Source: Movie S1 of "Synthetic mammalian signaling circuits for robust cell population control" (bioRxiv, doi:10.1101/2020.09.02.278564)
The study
The authors build synthetic circuits in CHO-K1 hamster cells that use the plant hormone auxin as a cell-to-cell signal, and test how the circuits affect population density in long culture.

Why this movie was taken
It follows Sender-Receiver-PIN2 cells in continuous culture. They carry iaaH, which makes the auxin IAA from the added precursor IAM; PIN2, an auxin exporter; and osTIR1 with mCherry-AID-BlastR, a blasticidin-resistance protein designed to be degraded when auxin is present. Left panel: 0 µM IAM (labelled "Uncontrolled growth"). Right panel: 100 µM IAM (labelled "Negative feedback"). Blasticidin was used in these cultures; its dose in this movie is not stated. Greyscale fluorescence; the channel is not stated. 20x objective, about one image per hour; printed clock 0.0 to 17.9 days. Part of the medium was replaced every 12 h. The related figure notes data missing on day 6 from an acquisition error. Scale bar 200 µm (printed "uM").

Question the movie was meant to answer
How does cell density change over time with and without the precursor?

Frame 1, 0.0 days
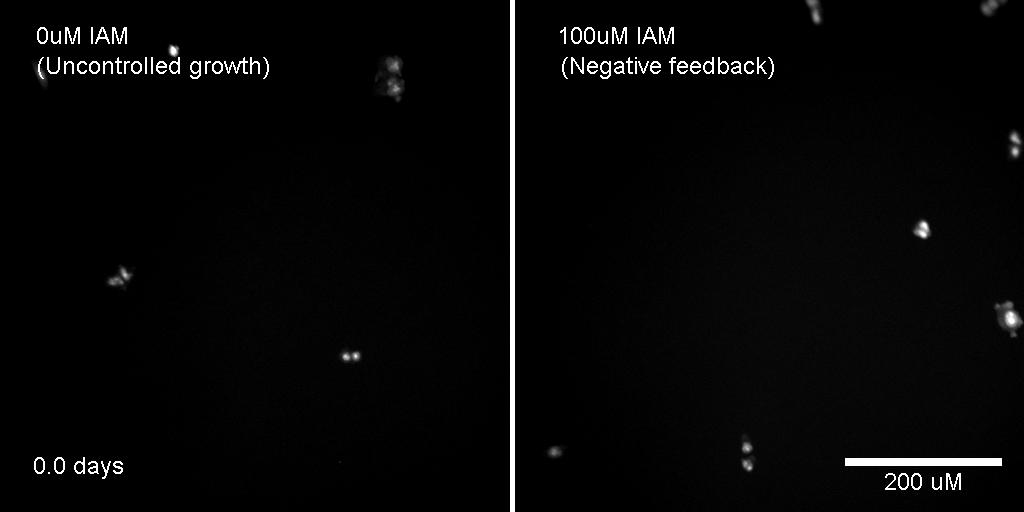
These CHO-K1 cells are engineered to sense their own crowding through auxin. In each cell, iaaH converts IAM to IAA, and PIN2 pumps IAA out, so the medium should become a shared pool that rises with cell number. From other work, protonated IAA can re-enter cells by diffusion. Inside, it joins osTIR1 to the AID tag, and the host ubiquitin ligase and proteasome destroy mCherry-AID-BlastR. With less resistance protein, blasticidin can block translation and slow or kill the cells. PIN2 probably also keeps internal IAA low, so that each cell responds more to the shared pool than to its own product. Without IAM this loop should stay open and resistance persist; the experiment asks whether closing it restrains density over many days.

Both populations now start far below confluence, with only a handful of isolated cells and small clusters per field and wide empty substrate between them, so little collective auxin should yet have built up even with IAM. Several cells sit as compact, touching pairs, perhaps recent daughters or cells that settled together. Slightly more cells lie in the IAM field, which at these numbers is probably seeding chance. Since the channel is not stated, brightness cannot be read as BlastR level.

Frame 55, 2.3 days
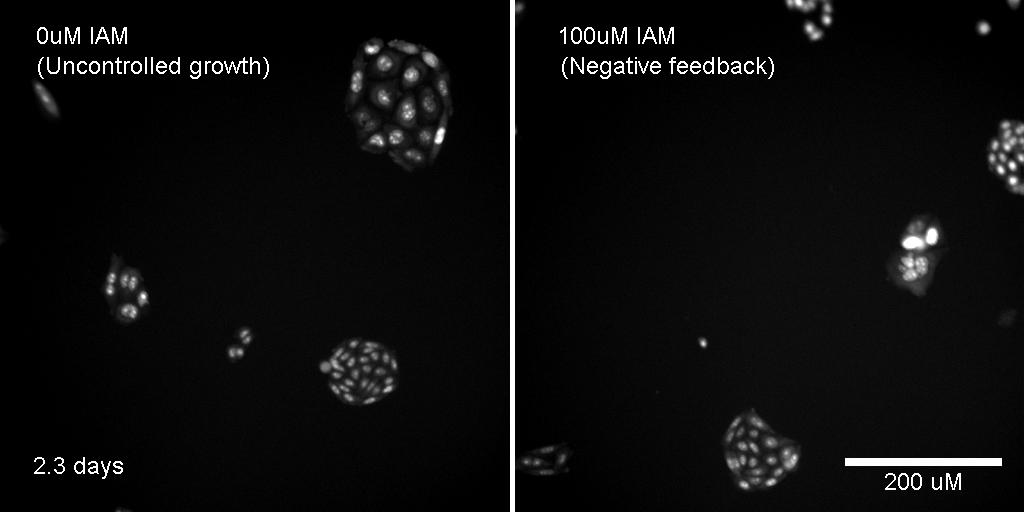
Both populations are in near-exponential growth, and the feedback has no obvious grip yet, as expected while few cells feed the auxin pool. Without IAM, one pair expands through about four and then eight cells to roughly 30, a doubling time near 14 hours, typical of CHO cells. With IAM, a founder pair reaches about 20, so blasticidin resistance is probably still sufficient. Daughters stay together, building cohesive islands rather than scattering.

Growth varies between clones in both conditions: one elongated cell without IAM never divides, while a slow IAM cluster contains a broad cell with several clustered nuclear bodies, perhaps from failed cytokinesis. Because both conditions have poor growers, inherited differences or drug stress are as plausible as auxin.

The signal is now clearly concentrated in nuclei, so some compact pairs I called cells earlier were probably neighbouring nuclei.

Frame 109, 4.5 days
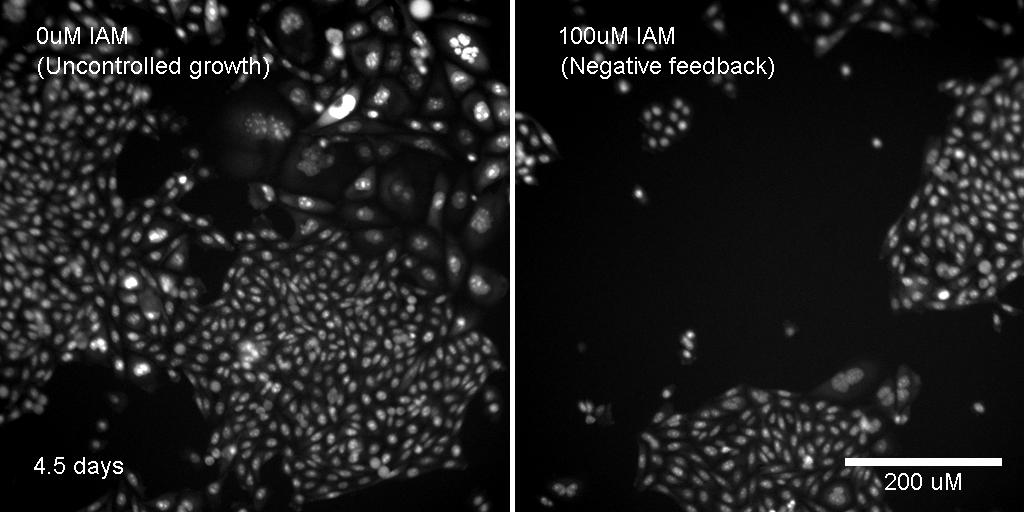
The two populations now diverge, as expected if collective IAA is beginning to weaken blasticidin resistance, though clonal chance could still explain part of the gap. Without IAM, the compact island of roughly 30 cells reaches several hundred, close to its earlier doubling rate, and merges with a colony that has grown in from outside the field; cells now cover most of the substrate. With IAM, the largest islands still enlarge, but the lower one's free edge barely advances after about 3.8 days and much of the field stays empty. Both large IAM islands are cut by the field edge, so their growth is undercounted.

The slow IAM cluster is overtaken by its neighbouring island and mostly lost by 4.5 days: one cell's nuclear signal turns granular by 3.9 days and is gone by 4.2, probably through death, while the advancing island encloses the rest, leaving a bright nucleus at its margin. A cluster of about 15 nuclei appears within a single hour at 4.5 days, too fast for division, so it probably resettled or drifted in.

Without IAM, one clone grows slowly into giant cells with many-lobed or multiple nuclei, probably from failed divisions. Such defects therefore do not require added IAM.

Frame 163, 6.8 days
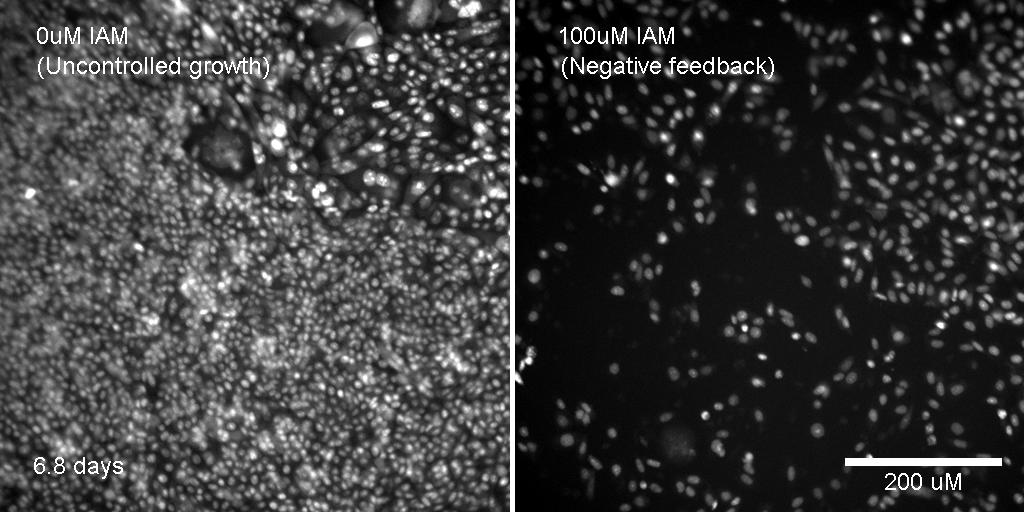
The IAM population first overshoots and then thins, the delayed behaviour expected of this feedback. Until about 6.0 days the islands expand and pack to about 600 nuclei in the field, and compact clusters again appear too quickly for division, supporting resettling. So the stalled edge I linked to weakening resistance at 4.5 days was not a lasting brake. Between 6.0 and 6.1 days cells in both conditions move as far as they normally do in about 6 to 8 hours, so some hours probably went unrecorded and uncounted by the clock. Across that break the lower island loosens; by 6.4 days it is scattered cells, and by 6.8 the right-hand one is visibly sparser and the field holds about 400 nuclei. Cell loss probably outweighs division, although dispersal contributes. The lag is plausible because IAA must accumulate despite medium changes and blasticidin must then kill. BlastR loss itself may be quick: in other mammalian cells auxin removes AID-tagged proteins with half-times of about 20 minutes to 2.5 hours [PMC7659001]. Direct IAM or IAA toxicity is not excluded here.

Without IAM, cells close the gaps by about 5.3 days and keep crowding, with smaller, overlapping nuclei suggesting multilayering. Confluence alone therefore does not halt them. Smaller cells increasingly occupy the giant-cell clone's territory, and one giant cell is squeezed into a rounder shape.

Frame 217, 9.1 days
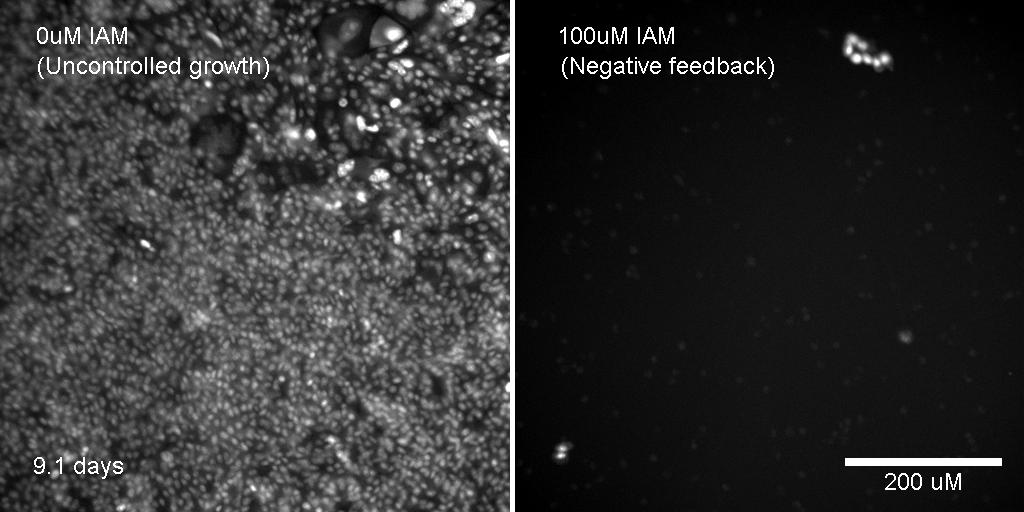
With IAM, the population collapses almost completely, the strongest sign yet of delayed feedback overshooting its target. At 7.2 days many nuclei are smaller and rounder, probably condensing in dying cells. Bright nuclei fall from about 300 near 7.1 days to about 20 by 7.6, among faint specks that are probably remnants. Losing most of the field in half a day means synchronous death and detachment, not just arrested division. The cells probably shared a high IAA pool until BlastR fell too low to resist blasticidin. A scatter of bright round bodies then appears within an hour at 7.6 days and mostly vanishes within hours, probably dying cells stirred up and resettled. The last attached cell from the old field stretches out near 8.6 days but is gone by 8.9.

Regrowth starts from newcomers. A cluster of about three nuclei settles at 8.2 days and reaches about nine by 9.1, consistent with a normal CHO pace. A separately settled cell rounds up at 8.9 days and is two cells by 9.0, a clear division. Fewer producers plus medium replacement should lower IAA and let cells rebuild BlastR; escape mutants would look the same so far.

Without IAM, the sheet stays packed with little further net growth, probably reaching nutrient or space limits. Giant multinucleate cells persist within it.

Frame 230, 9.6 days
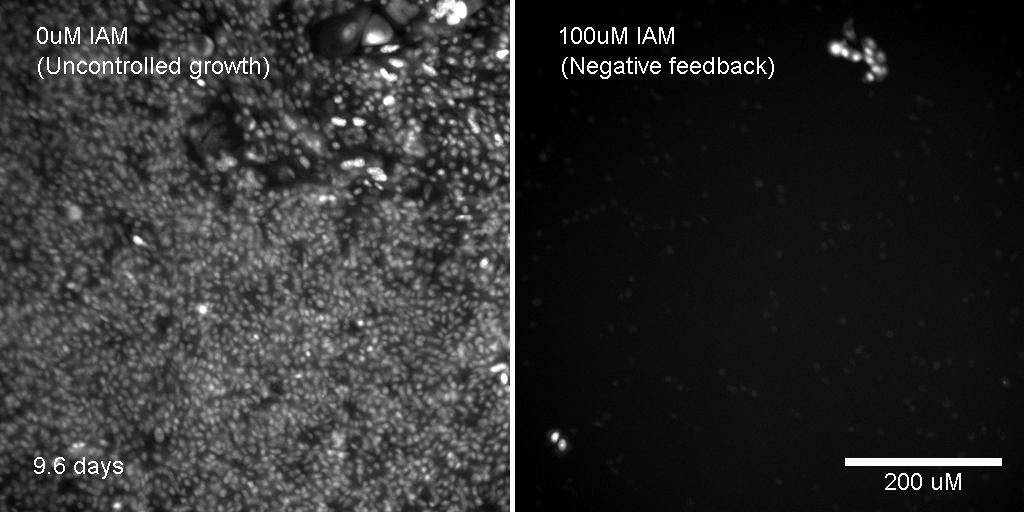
The few cells under IAM are holding on, but growth of the upper cluster has slowed. It loosens from a compact group into two linked lobes, so its cells are probably attached and spreading rather than dying. It gains at most one or two nuclei, reaching about ten, although overlap makes the count uncertain; at a 14-hour doubling time it would nearly have doubled in this half day, so the normal pace of the previous day has not lasted. The lower pair remains two, but its cells were born only near 9.0 days and were not yet due to divide, so they say little either way. Residual IAA could be limiting BlastR while blasticidin slows translation, but damage or clonal differences would look similar. An isolated dim body disappears between 9.2 and 9.3 days. The faint specks hold their places for hours and then all rearrange at once, so they are loose remnants moved when the medium is disturbed rather than attached survivors.

Without IAM, the sheet remains crowded with no clear net change. Cells still rearrange around the giant cells, whose lobed nuclei shift and change shape, so the plateau is not a static population.

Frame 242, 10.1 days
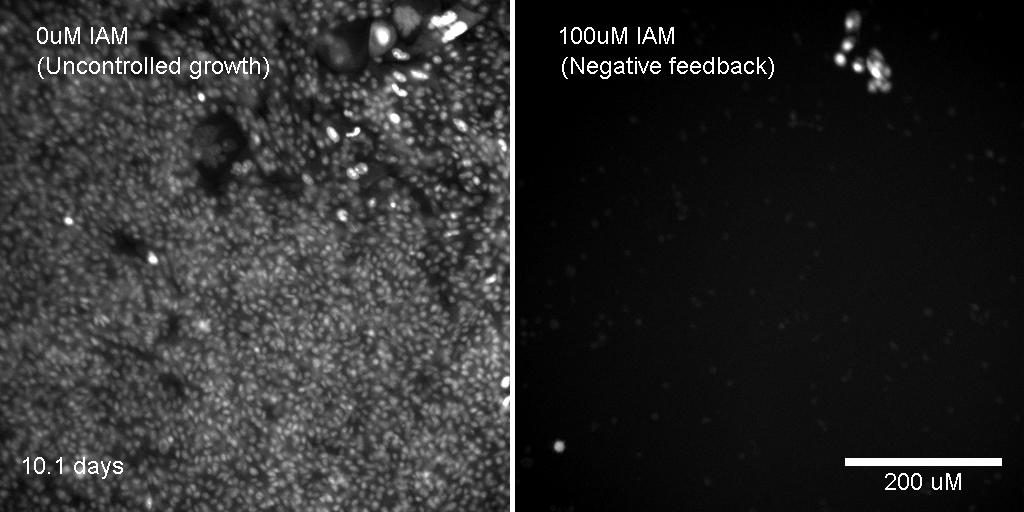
The IAM survivors are still alive but barely multiplying, so any relief from the feedback has yet to become clear regrowth. In the upper cluster, one lobe opens into separate cells, including one extending away from the group, while the other stays compact. The total remains near ten, so this is spreading and migration more than division. The lower pair reads as a single body by about 9.7 days and later dims and rounds; one cell probably died or detached, although overlapping nuclei could look the same. Residual IAA could still be keeping BlastR low, but prior blasticidin damage or slow clones also fit.

Without IAM, the sheet keeps its density while individual cells turn over. Among the abnormal cells, one lobed nucleus compacts by 9.9 days, blurs, and is gone within hours, probably through death and detachment, though a failed mitosis is possible. Its neighbour's nucleus resolves into rounded lobes, and small gaps open elsewhere in the sheet. The plateau therefore probably includes some cell loss even without added auxin precursor.

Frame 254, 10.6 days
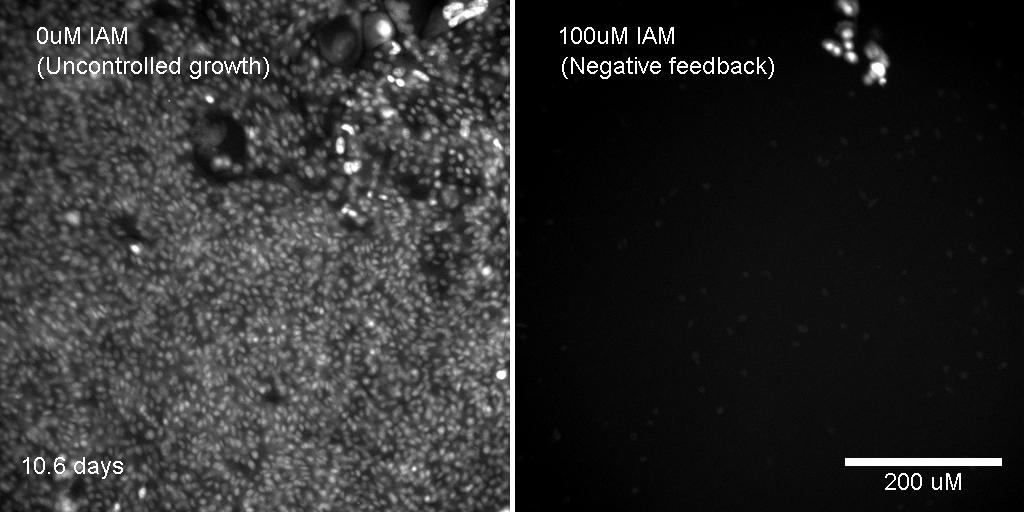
The population under IAM loses another survivor, so killing outlasts the main collapse by about three days. The isolated lower cell, already rounded, condenses into a small bright body by 10.2 days, breaks into pieces by 10.3, fades and is gone by about 10.5. That order suggests apoptosis and detachment; a mitosis would have left daughters. Its neighbours were lost long before, so locally made IAA is probably low. Either the shared medium still holds enough IAA to suppress BlastR, or blasticidin damage done earlier is killing late. The upper cluster persists at roughly ten nuclei: one lobe shifts outward while the other packs into a brighter, overlapping clump, again rearrangement without clear net division.

Without IAM, the sheet keeps its density while cells continue to rearrange. Large, lobed nuclei change shape and neighbours, and a sparse patch beside the abnormal clone widens modestly, through local loss or cells moving away. The surrounding sheet has not refilled it, suggesting weak net growth at this crowded plateau.

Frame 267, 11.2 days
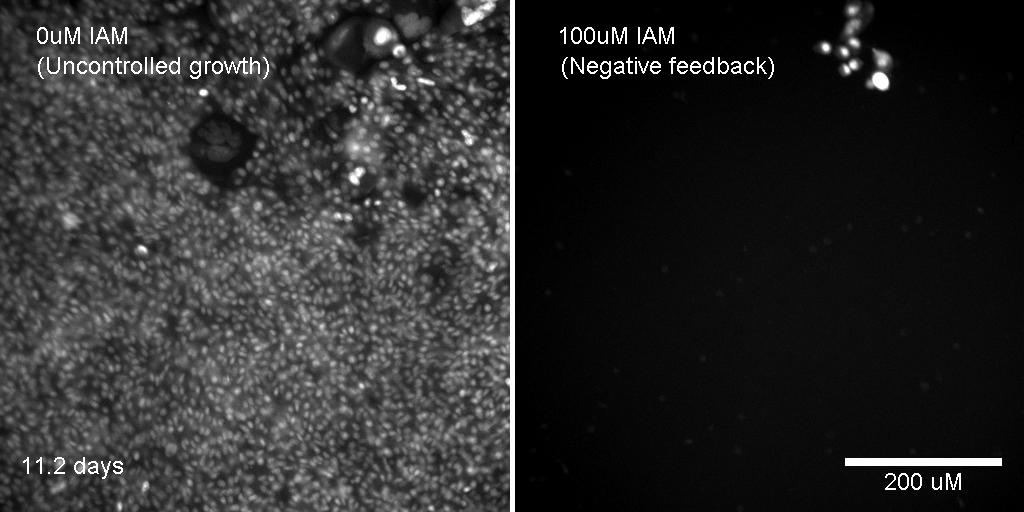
The IAM survivors are persisting without clear net division: the upper cluster still holds about nine or ten nuclei, and separate ones emerge as its compact clumps loosen. More than half a day without a clear rise, longer than the ~14-hour doubling seen earlier in unsupplemented cells, fits residual auxin still suppressing BlastR, or lasting blasticidin damage. No survivor clearly dies here, so killing may be easing, but the cells have not yet rebuilt growth.

Without IAM, the sheet stays dense while the abnormal clone loses another member. Two large lobed nuclei, or lobes of one cell, draw together by 11.0 days, then blur into a bright mass and fade to haze by 11.2, probably as the cell rounds, dies and lifts off. A neighbouring giant cell instead persists, its large, lobed nucleus becoming clearer inside a dark, rounded outline. That outline is probably unlabelled cytoplasm, so some of the sparse area I read as lost cells may have been occupied.

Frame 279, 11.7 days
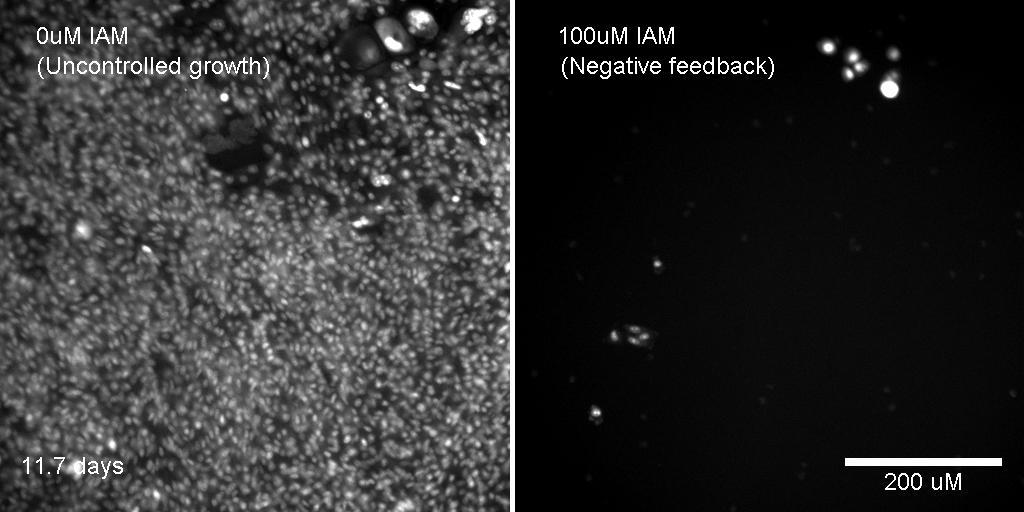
Under IAM, loss and renewal now occur together. Two nuclei appear in the empty substrate at 11.2 days, too suddenly to be local growth, so their cells probably settled. The cells attach and move apart; then each rounds into a bright ball and gives two daughters, the first near 11.4 days and the second about an hour later. Such near-synchronous division suggests the two are sisters. It also shows that these cells have enough resistance to cycle, whether through lower IAA and recovering BlastR or an escape mutation. A large dim body that settles at the same time stays pale and is gone by 11.7 days, probably a dying giant cell. Two more small bodies arrive by 11.7 days, again probably by settling.

The upper survivors instead lose the lobe near the field edge between 11.6 and 11.7 days, probably by detachment. One remaining cell stays round and bright for hours, too long for normal mitosis, suggesting arrest or dying.

Without IAM, the sheet stays crowded. The dying-cell haze clears, supporting detachment, while the giant cell's lobed nucleus shifts to one side as neighbours crowd over its outline.

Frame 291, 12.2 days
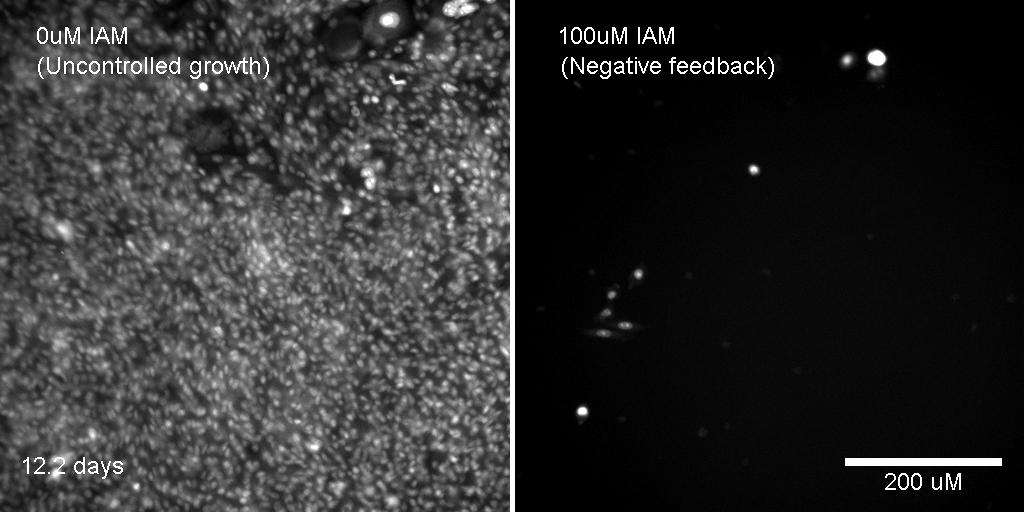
Under IAM the population is still split: the upper survivors are mostly lost while the newly settled cells establish themselves and start a second round of division. The chain of about four upper cells lasts until 12.1 days, its end cell swelling and blurring, then vanishes within an hour, leaving about three bodies. A bright round body appears in empty substrate at the same time, perhaps a displaced member. This loss and the one near 11.7 days are about half a day apart, so medium replacement may be dislodging cells already weakened by blasticidin. The lower newcomers elongate, flatten and spread apart, showing firm attachment. At 12.1 days one colony nucleus gives way to two pale rounded bodies, which become two small nuclei by 12.2, probably a division; another nucleus disappears at the same moment, so the total stays near five. A separate newcomer rounds and brightens, probably stressed or dying.

Without IAM, density holds. The abnormal clone loses another member by 11.9 days, and its giant neighbour's nucleus compacts. Two large, dim nuclear lobes emerge in a dark patch, confirming that some apparent gaps are occupied by giant cells.

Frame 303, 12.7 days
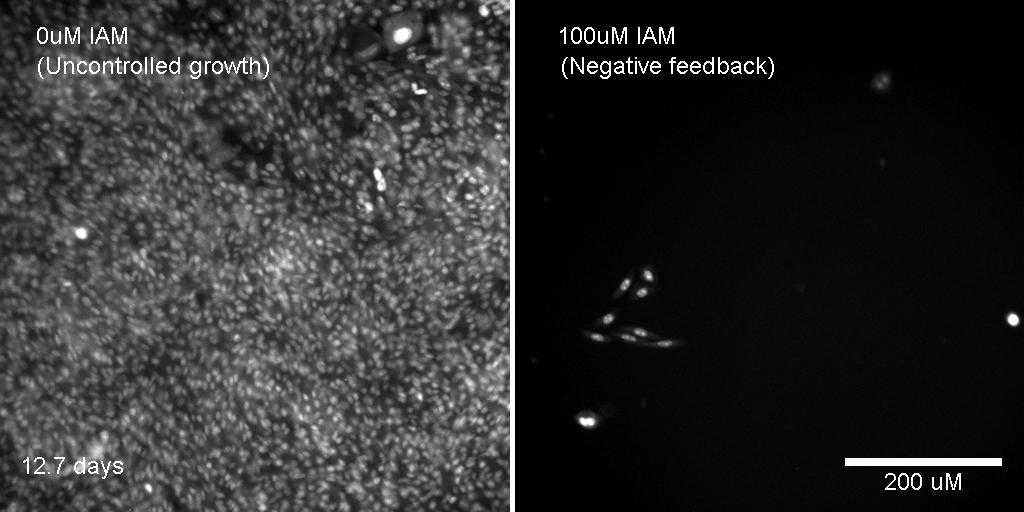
Under IAM, the surviving population is turning over: the newly settled cells multiply as the last of the old upper cluster goes. The newcomers rise from about five nuclei to about eight between 12.2 and 12.3 days, as three cells divide one after another: one yields two rounded daughters, the single cell above the colony rounds and splits, and a flat cell at the base becomes two. The daughters flatten and elongate within hours. Counting from the divisions near 11.4 to 11.5 days, the colony's cycle is roughly 15 to 20 hours, no faster than the early ~14. Lower IAA with recovering BlastR could permit this, as could an escape mutation; arrival from outside shows only that these cells are viable, not why.

The upper bright body fades to haze by 12.5 days and its neighbour is gone by 12.7, while the isolated round body dims and vanishes by 12.5, probably all dying or detached cells. The stressed newcomer now shows two bright lobes, either division or nuclear fragmentation. Another round body has arrived at the field edge.

Without IAM, density holds while the giant-cell clone shrinks: a dim-lobed nucleus fades and smaller cells narrow its dark territory.

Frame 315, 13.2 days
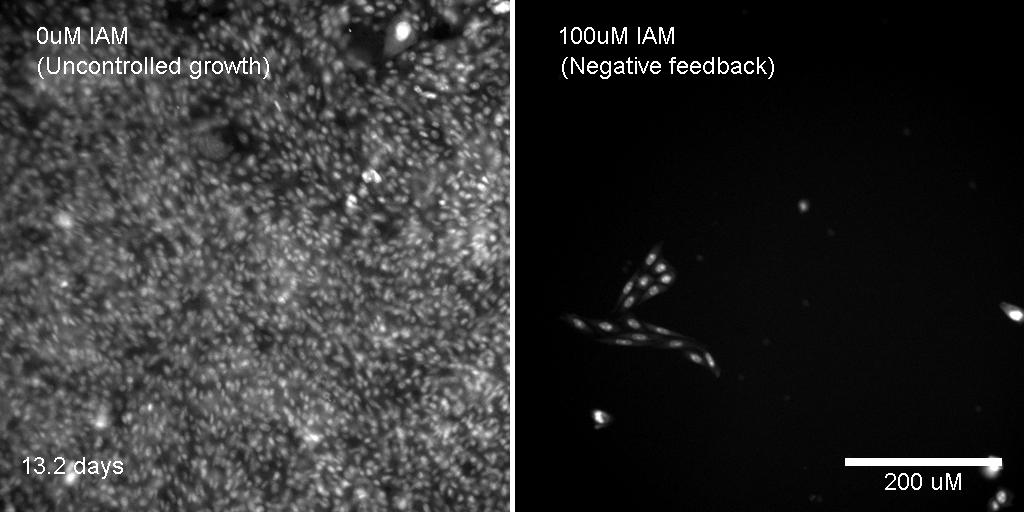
Under IAM, the newcomer colony is now growing at close to full pace, so whatever protected these cells from blasticidin is sufficient for regular cycling. Around 12.9 days several nuclei round up or appear as tight pairs, including one at the colony's leading tip; within hours the daughters flatten and elongate, taking the colony from about eight nuclei to about 14. With the previous divisions between 12.1 and 12.3 days, this round took roughly 14 to 17 hours, near the early unsupplemented pace. Low IAA with restored BlastR and an escape mutation both still fit.

Other cells vary. The edge arrival spreads into a tapered, attached cell, while the stressed newcomer keeps two bright lobes together for about ten hours, more like failed division. The last upper body vanishes by 13.2 days as several others appear elsewhere, about half a day after the previous exchange of cells, so medium replacement is probably redistributing loose ones.

Without IAM, the sheet remains dense, with no clear net change.

